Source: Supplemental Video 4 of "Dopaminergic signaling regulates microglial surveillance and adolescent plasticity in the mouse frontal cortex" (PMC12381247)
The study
The authors image microglia, the brain's resident immune cells, by two-photon microscopy through a chronic cranial window in awake, head-fixed mice, and test whether microglia respond to activity of the dopamine axons that run from the midbrain (VTA) to frontal area M2.

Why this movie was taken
It follows microglia in M2 of an adolescent mouse after optogenetic stimulation; a separate movie shows unstimulated microglia. Mice are Cx3cr1-GFP x Th-Cre, so microglia carry GFP (shown here in white; the axon channel does not appear to be shown). Cre-dependent ChR2-tdTomato virus in the VTA makes dopamine axons light-sensitive. Blue light (473 nm) was given over the window as brief 50 Hz trains, one per minute for 10 min. Each frame is a 30 µm maximum-intensity projection, one every 10 min, labelled 10 to 80 min post-stim; the text is not fully clear whether this clock starts at the beginning or end of stimulation. Single panel. Scale bar 20 µm.

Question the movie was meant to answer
What do microglia and their processes do in the period after dopamine axon stimulation, and does their coverage of the surrounding tissue change?

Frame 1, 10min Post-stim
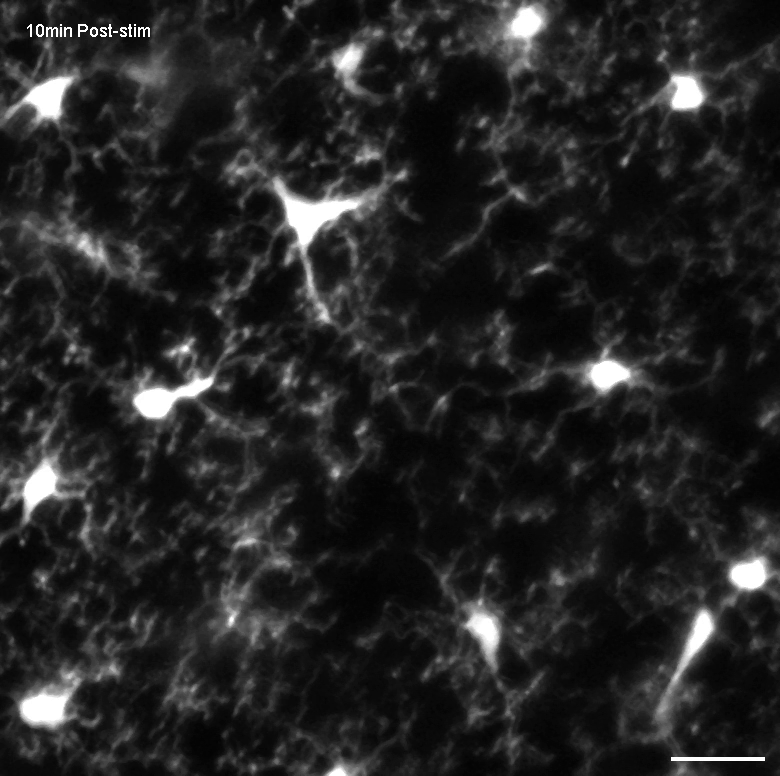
Microglia, the resident immune cells of the brain, divide this patch of frontal cortex among themselves. About a dozen GFP-filled cell bodies, some cut by the edge of the field, sit mostly 30 to 50 µm apart, and each sends out a few thick primary processes that split into a fine, lacy arbor. In other work, these arbors constantly extend and retract at their tips by actin remodelling while the cell bodies stay put, and P2Y12 receptors steer them toward ATP and ADP released by active or injured cells. Neuromodulators also set their reach: noradrenaline in awake mice tends to hold processes back. The experiment asks whether phasic firing of VTA dopamine axons, unlabelled here, changes how much tissue microglia survey.

At 10 min the cells are ramified and look healthy, with small bodies and branched arbors rather than the rounded, process-poor form of strong activation. The three-pronged cell and its neighbour with one stout process both feed into thin branches that curl around unlabelled, rounded spaces, probably neuronal cell bodies. Coverage is incomplete, with sizeable gaps between arbors, some of which may be vessels. With no pre-stimulation frame, I can't say whether the response has already begun, so this is the reference for later change.

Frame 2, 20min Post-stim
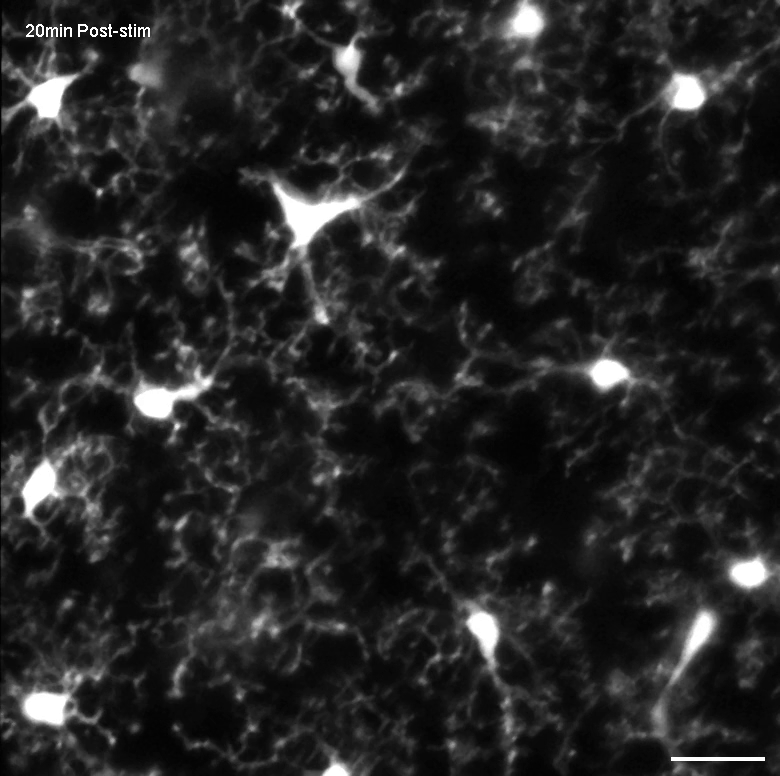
The microglia are remodelling their fine branches while their cell bodies and thick primary processes stay anchored, the pattern expected of surveillance rather than migration. Over ten minutes the somata shift by no more than about 1 µm, and the three-pronged cell keeps its main arms, yet much of the lace between cells has been redrawn. The clearest change is an exchange of territory. The long, forked branch below the uppermost cell, some 45 µm of path, is largely gone, while the facing side of the three-pronged cell fills with fine branches. The cell with one stout process shows a thin branch running up from its tip, already traceable at 10 min and now sharper, and others spread from its far side toward the neighbour at the edge, which has a denser mesh beside its body.

Actin-driven extension and retraction can probably account for this; in awake mice, processes heading for a laser lesion advance at about 1.6 µm per minute (PMC6513965). Gains and losses are mixed, with no convergence on one site, as an injury would cause. The 10 min frame was more smeared by motion, so part of the richer lace is better resolution, and dopamine's contribution remains open.

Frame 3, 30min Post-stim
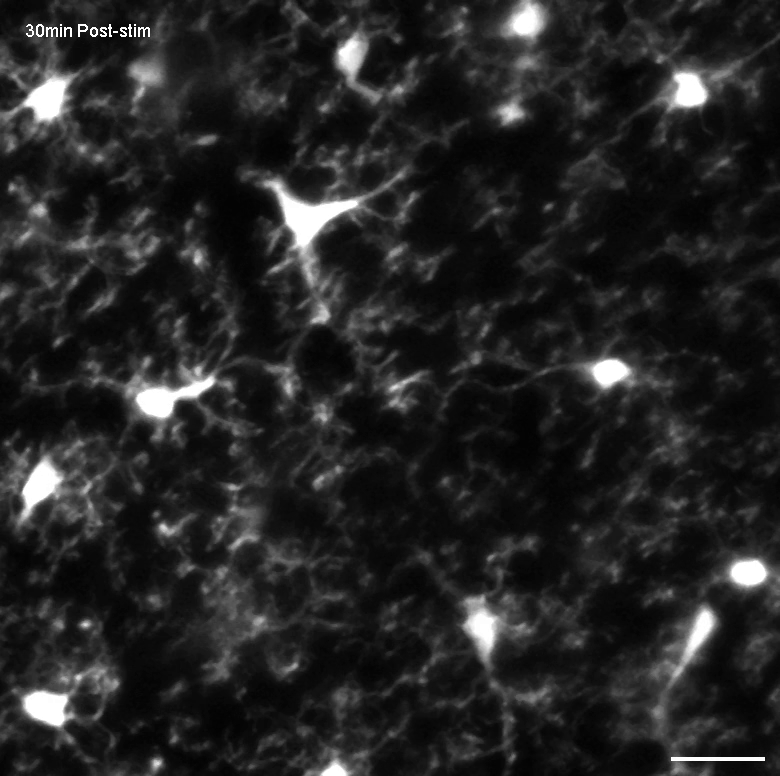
The microglia keep reshaping their fine arbors around fixed cell bodies, with no sign yet of a coordinated advance. The cell with one stout process loses most of the thin branch that rose from its soma, and its earlier link round to the edge neighbour fades; the edge neighbour in turn now has a thin diagonal branch pointing back toward it. From the tip of the stout process, a side arc that was faint at 20 min now stands out, reaching a tuft below the three-pronged cell. That suggests a strengthened branch on one side while others withdraw. The lower-left microglion closes a ring beside its body: the hooked process that already cupped a dark space at 10 and 20 min now meets a branch from above, around a space about 7 µm wide. It may be holding a neighbouring cell or large process; this doesn't show engulfment.

Much of the distal lace looks sparser, including below the upper-right cell, so coverage has not clearly risen. However, fine branches throughout the field are smeared along one diagonal, probably by brain motion in the awake mouse, so I wouldn't read their fading as general retraction. Somata remain branched and unclustered, arguing against an injury response.

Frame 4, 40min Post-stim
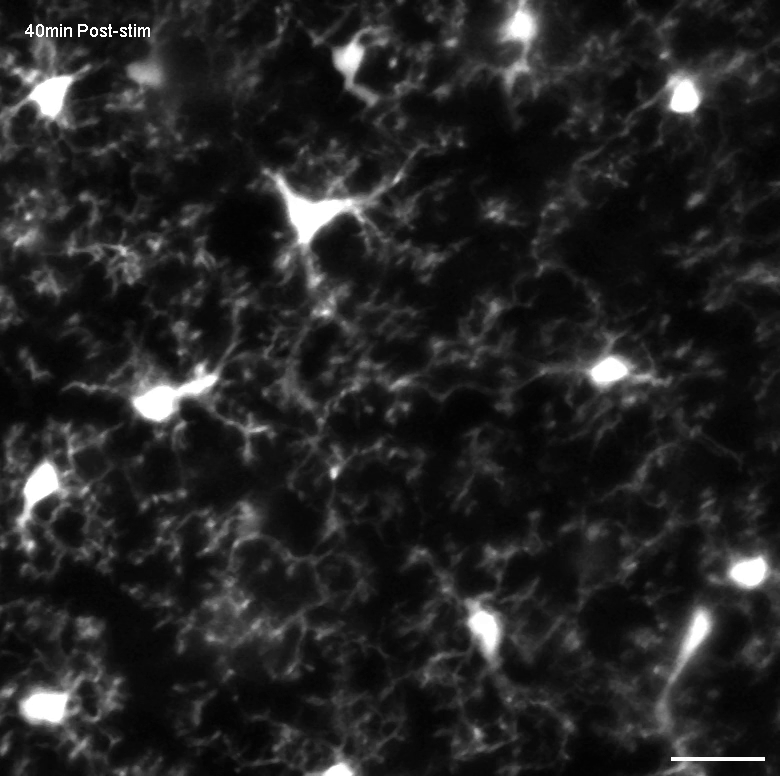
The microglia are still exchanging branches around fixed somata, and the three-pronged cell shows the most striking change. Its descending arm, continuous from 10 to 30 min, breaks up: a short stump stays on the soma, then a dim gap of a few micrometres, then a bright knob exactly where the arm's tip has been since 10 min. A tip that holds its place while the shaft dims suggests thinning of the shaft or a turn out of the imaged depth, not withdrawal of the whole process. Below it, thin processes still skirt a rounded dark space, probably a neuronal soma.

The cell with one stout process shows finer turnover: its side arc is dimmer, the branch beneath now ends in a brighter fork, and its upward strand persists near the tip. The mid-right cell shows an upward branch that arcs over some 20 µm, but segments of the same course were visible at 10 min, so it is probably a branch regained or better resolved rather than newly grown. The lower-left cell's ring persists, and the left-edge cell now has two loops beside its body. Some of the thinning at 30 min was probably motion blur, so I can't read the better-resolved lace as added coverage or assign it to dopamine.

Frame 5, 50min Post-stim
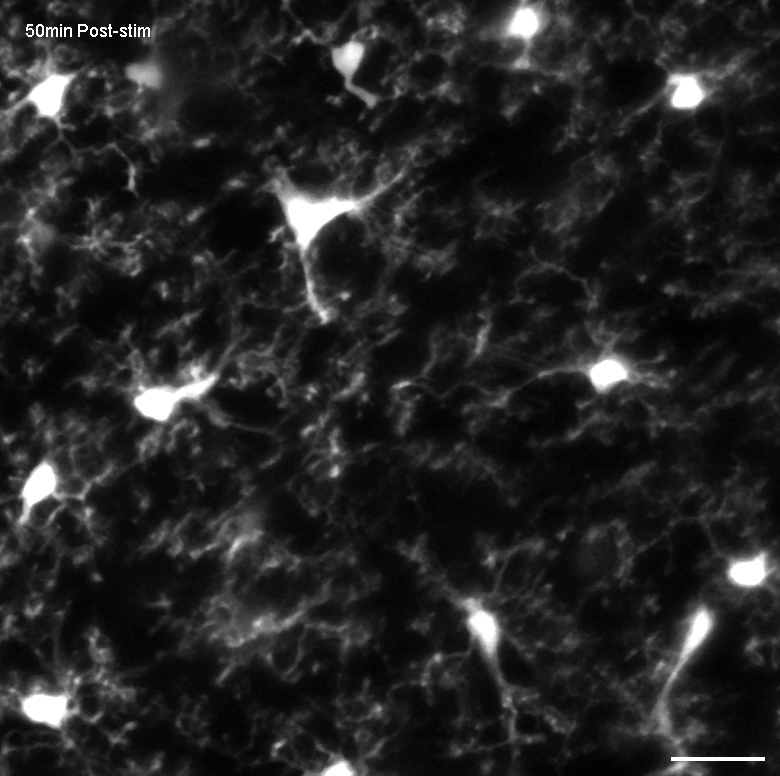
The microglia continue to trade branches around anchored somata, and the three-pronged cell recovers its descending arm. The stump and separate knob of 40 min are again one continuous shaft, about 17 µm long, ending at the same spot as before. Returning so exactly to the same tip fits an existing process that thinned and refilled with GFP-bearing cytoplasm, or passed briefly out of depth, better than retraction and regrowth. The upper-left cell's forked branch is now clearest, about 25 µm along its path; its first part follows a course seen earlier, and a bright far end has appeared, which outgrowth or a depth shift could explain. The mid-right cell's arc also stands out more along its far part, so it was probably a real branch.

Other branches are given up. The cell with one stout process loses its far-side branch and the bright fork beneath, where a thinner strand now extends, but a branch rises again from its soma along the 20 min course. The left-edge cell's larger loop has opened, while the small loop against its soma remains, so not all its contacts are equally brief.

Diagonal smearing returns, so the patchier lace isn't evidence of lost coverage. Remodelling remains local, with no clear net expansion.

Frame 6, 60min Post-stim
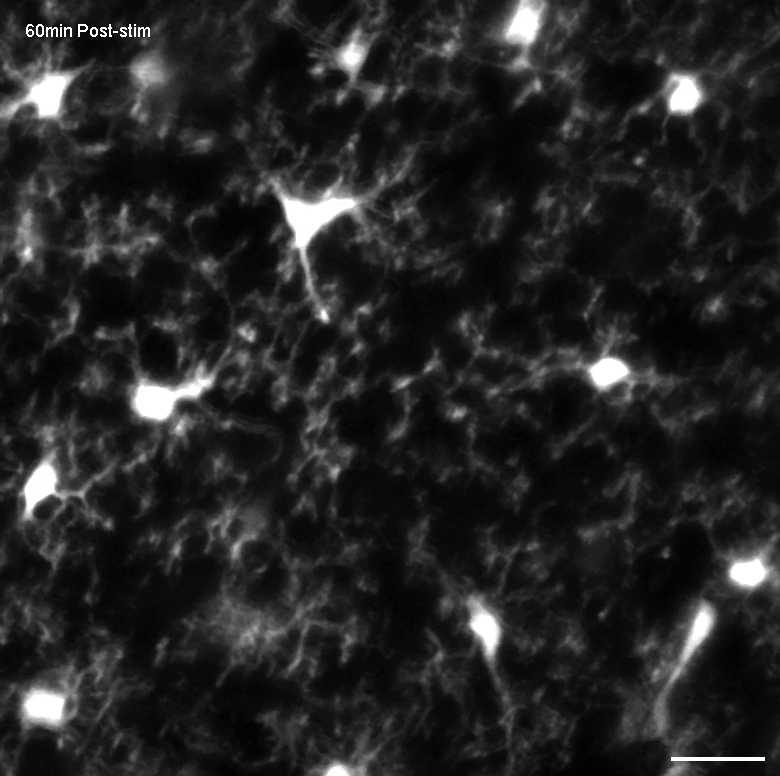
The microglia keep their somata anchored and redeploy fine branches, and the left-edge cell makes the clearest advance. Its side branch, visible over about 13 µm at 50 min, can now be followed for about 22 µm toward the cell with one stout process; growth at about 1 µm per minute would be enough. The small loop against its soma has kept its place since 40 min, so this looks like a held contact rather than repeated sampling. The cell with one stout process keeps the bent branch rising about 11 µm from its soma, flanking a dark space some 7 to 9 µm across, probably a neuronal soma. A thin strand from its stout tip can be followed toward the three-pronged cell, while its lower strand fades to a faint hooked trace.

The upper-left cell's forked branch is largely gone and most of the mid-right cell's arc is faint. Withdrawal at about 2 µm per minute could account for either, but motion makes fine losses unsafe to read here: several processes are doubled into parallel outlines, including the lower strand and those around the uppermost hooked cell. The three-pronged cell's descending arm persists, slimmer, with its knob at the same site, so the tip is the stable part. Redistribution remains clearer than net expansion, and dopamine's part is unresolved.

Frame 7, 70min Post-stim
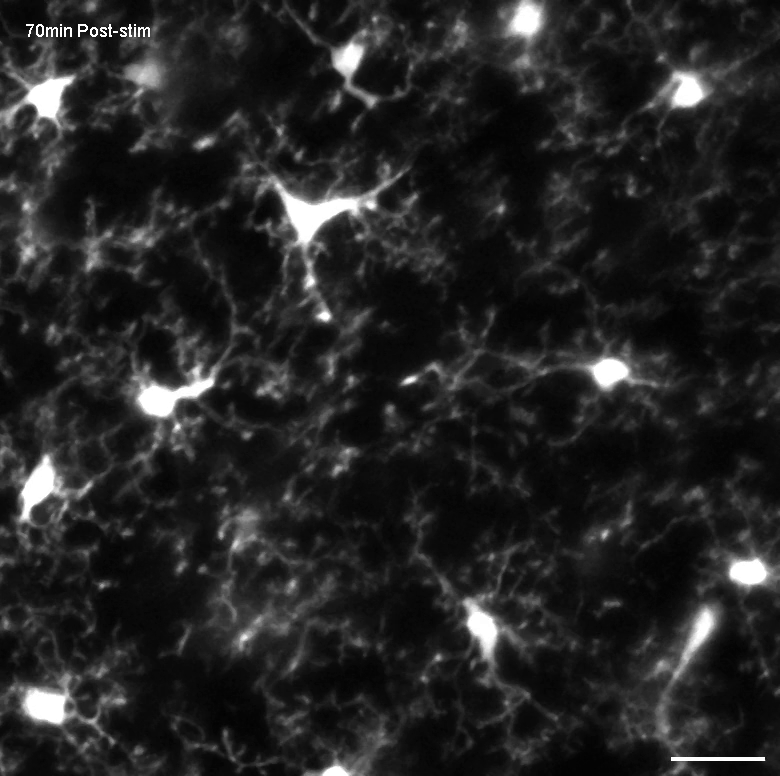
The microglia keep their somata and main arms in place, and some branches that had faded reappear along the same paths, so the underlying scaffold is steadier than the frame-to-frame turnover implied. The cell with one stout process shows its upward strand strongly again, some 30 µm from the tip; this is the branch already present at 10 and 20 min, distinct from the side arc, which is also traceable again. The mid-right cell's arc is faintly back, and the uppermost cell regains its hooked process, so their fading at 60 min was probably motion or depth. The lower-left cell's ring, blurred at 60 min, is sharp around the same dark space, which suggests a contact held for most of the hour.

Other changes look like real remodelling. The upper-left cell's forked branch does not return, and the tissue below that cell is now nearly empty of fine branches, so it has probably given up this territory. The three-pronged cell's descending arm becomes beaded, with side twigs, while the lace on its far side is as full as at any earlier time. The bottom-centre cell's straight descending process gives way to a spreading fork.

Gains and losses therefore fall in different places, and net expansion isn't evident.

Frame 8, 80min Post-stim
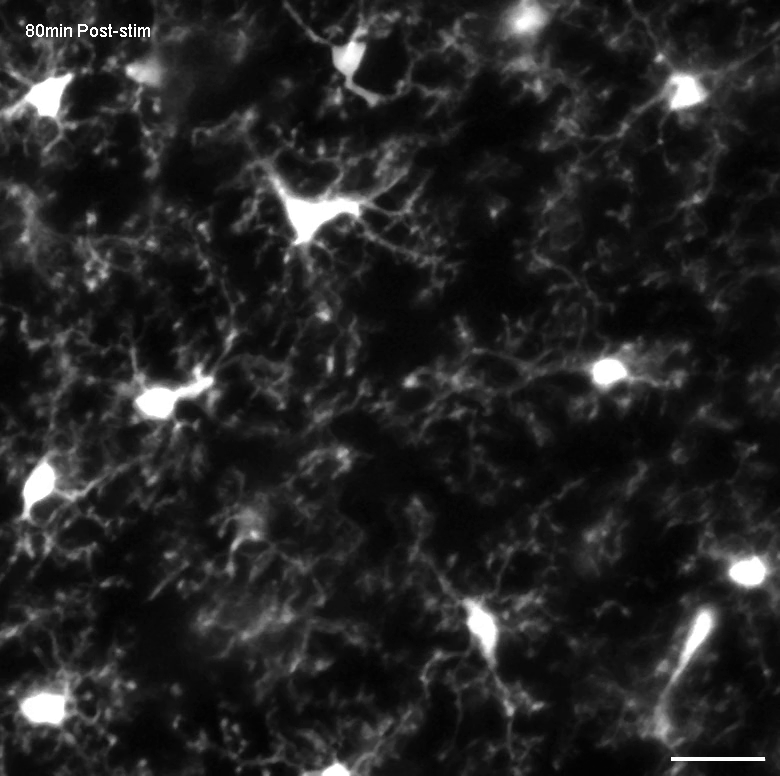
The microglia are still redistributing their branches around fixed somata, and the three-pronged cell changes at the level of its main arms. Its descending arm, beaded at 70 min, is reduced to a short stump with fine twigs, while the knob remains as a bright spot at the same site. The arm looked much like this at 40 min and was whole again by 50, so this may be another passing state rather than a final loss; the shaft has probably thinned or left the imaged depth while the tip stays anchored. The opposite arm now ends bluntly in a spray of branches, one reaching about 20 µm, where there was a finer mesh at 70 min. The soma is steady, so depth shift alone is a less likely explanation, and redeployed cytoplasm and actin a plausible one.

The cell with one stout process keeps its upward strand and soma branch, and the branch curving beneath it fades. The left-edge cell's branch toward this neighbour remains extended. The bottom-centre cell's straight process returns, so its 70 min fork was probably not lasting replacement. The area below the upper-left cell stays nearly empty.

The cells end ramified and dispersed, without injury-like convergence. Any net coverage change, or dopamine's role, needs measurement against pre-stimulation and unstimulated tissue.

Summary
Microglia survey cortex from anchored cell bodies: a few main processes carry a fine arbor whose twigs, in other work, move by actin remodelling. That baseline movement depends on the potassium channel THIK-1, while P2Y12 receptors direct processes to ATP (PMC5783715). At 10 min the cells are already ramified and spaced apart, and no soma clearly migrates through 80 min. Territory is exchanged locally. Between 10 and 20 min a long forked branch below the uppermost cell disappears for good, and lace fills the facing side of the three-pronged cell. From 50 to 60 min the left-edge cell lengthens a branch toward its neighbour, still present at 80 min. By 70 min the upper-left cell has lost its forked branch and the tissue below it is nearly empty. Other apparent losses reverse along the same paths, and the smeared frames, 10, 30 and especially 60 min, exaggerate turnover. The three-pronged cell's descending arm breaks up at 40 min, is whole at 50, and breaks up again at 80. No rounding or injury-like convergence appears.

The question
The movie answers this partly. Microglia stay rooted and ramified while fine branches turn over. The authors present it as increased surveillance after stimulation, but this field alone doesn't show a rise. Every frame has almost the same brightness distribution, so the images were probably normalised and a general gain or loss of coverage would be hidden. Taking the brightest 15% of each frame as process, about 57% of that area changes every ten minutes and 53% of the tissue is touched at least once, against 59% and 55% in the unstimulated movie. These are single fields in different animals, and the measure may be too coarse to detect a modest effect. An early response could precede the first frame: the authors describe reduced surveillance during stimulation, so a later rise could be a rebound. Without pre-stimulation frames, visible axons or a light-only control here, dopamine's role can't be judged.

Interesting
1. The three-pronged cell's descending arm fades at 40 and 80 min, yet the bright knob at its tip stays within about 1 µm of one site in all eight frames. This could be a stable contact, perhaps on a neuron or axon, fed by a shaft that varies in thickness. Moderate confidence in the fixed site, low in its partner; image faster in 3D with labelled neurons and axons.

2. Some contacts are held while others turn over. The lower-left cell cups the same dark space, about 7 µm wide, through most of the movie, and the left-edge cell keeps a small loop against its soma from 40 min. The upward strand from the stout process is also traceable throughout. Microglia may keep a thin scaffold with a few lasting contacts. Moderate confidence in persistence, low on mechanism; test with membrane-targeted and cytosolic reporters, labelled neurons and actin perturbation.

3. The elongated, tapered cell at lower right, about 25 µm long, barely changes while its neighbours remodel. It could be a vessel-associated microglion or a perivascular macrophage, which Cx3cr1-GFP also labels. Moderate confidence in its stability, low in identity; test with vessel dye and P2Y12 and CD206 staining.

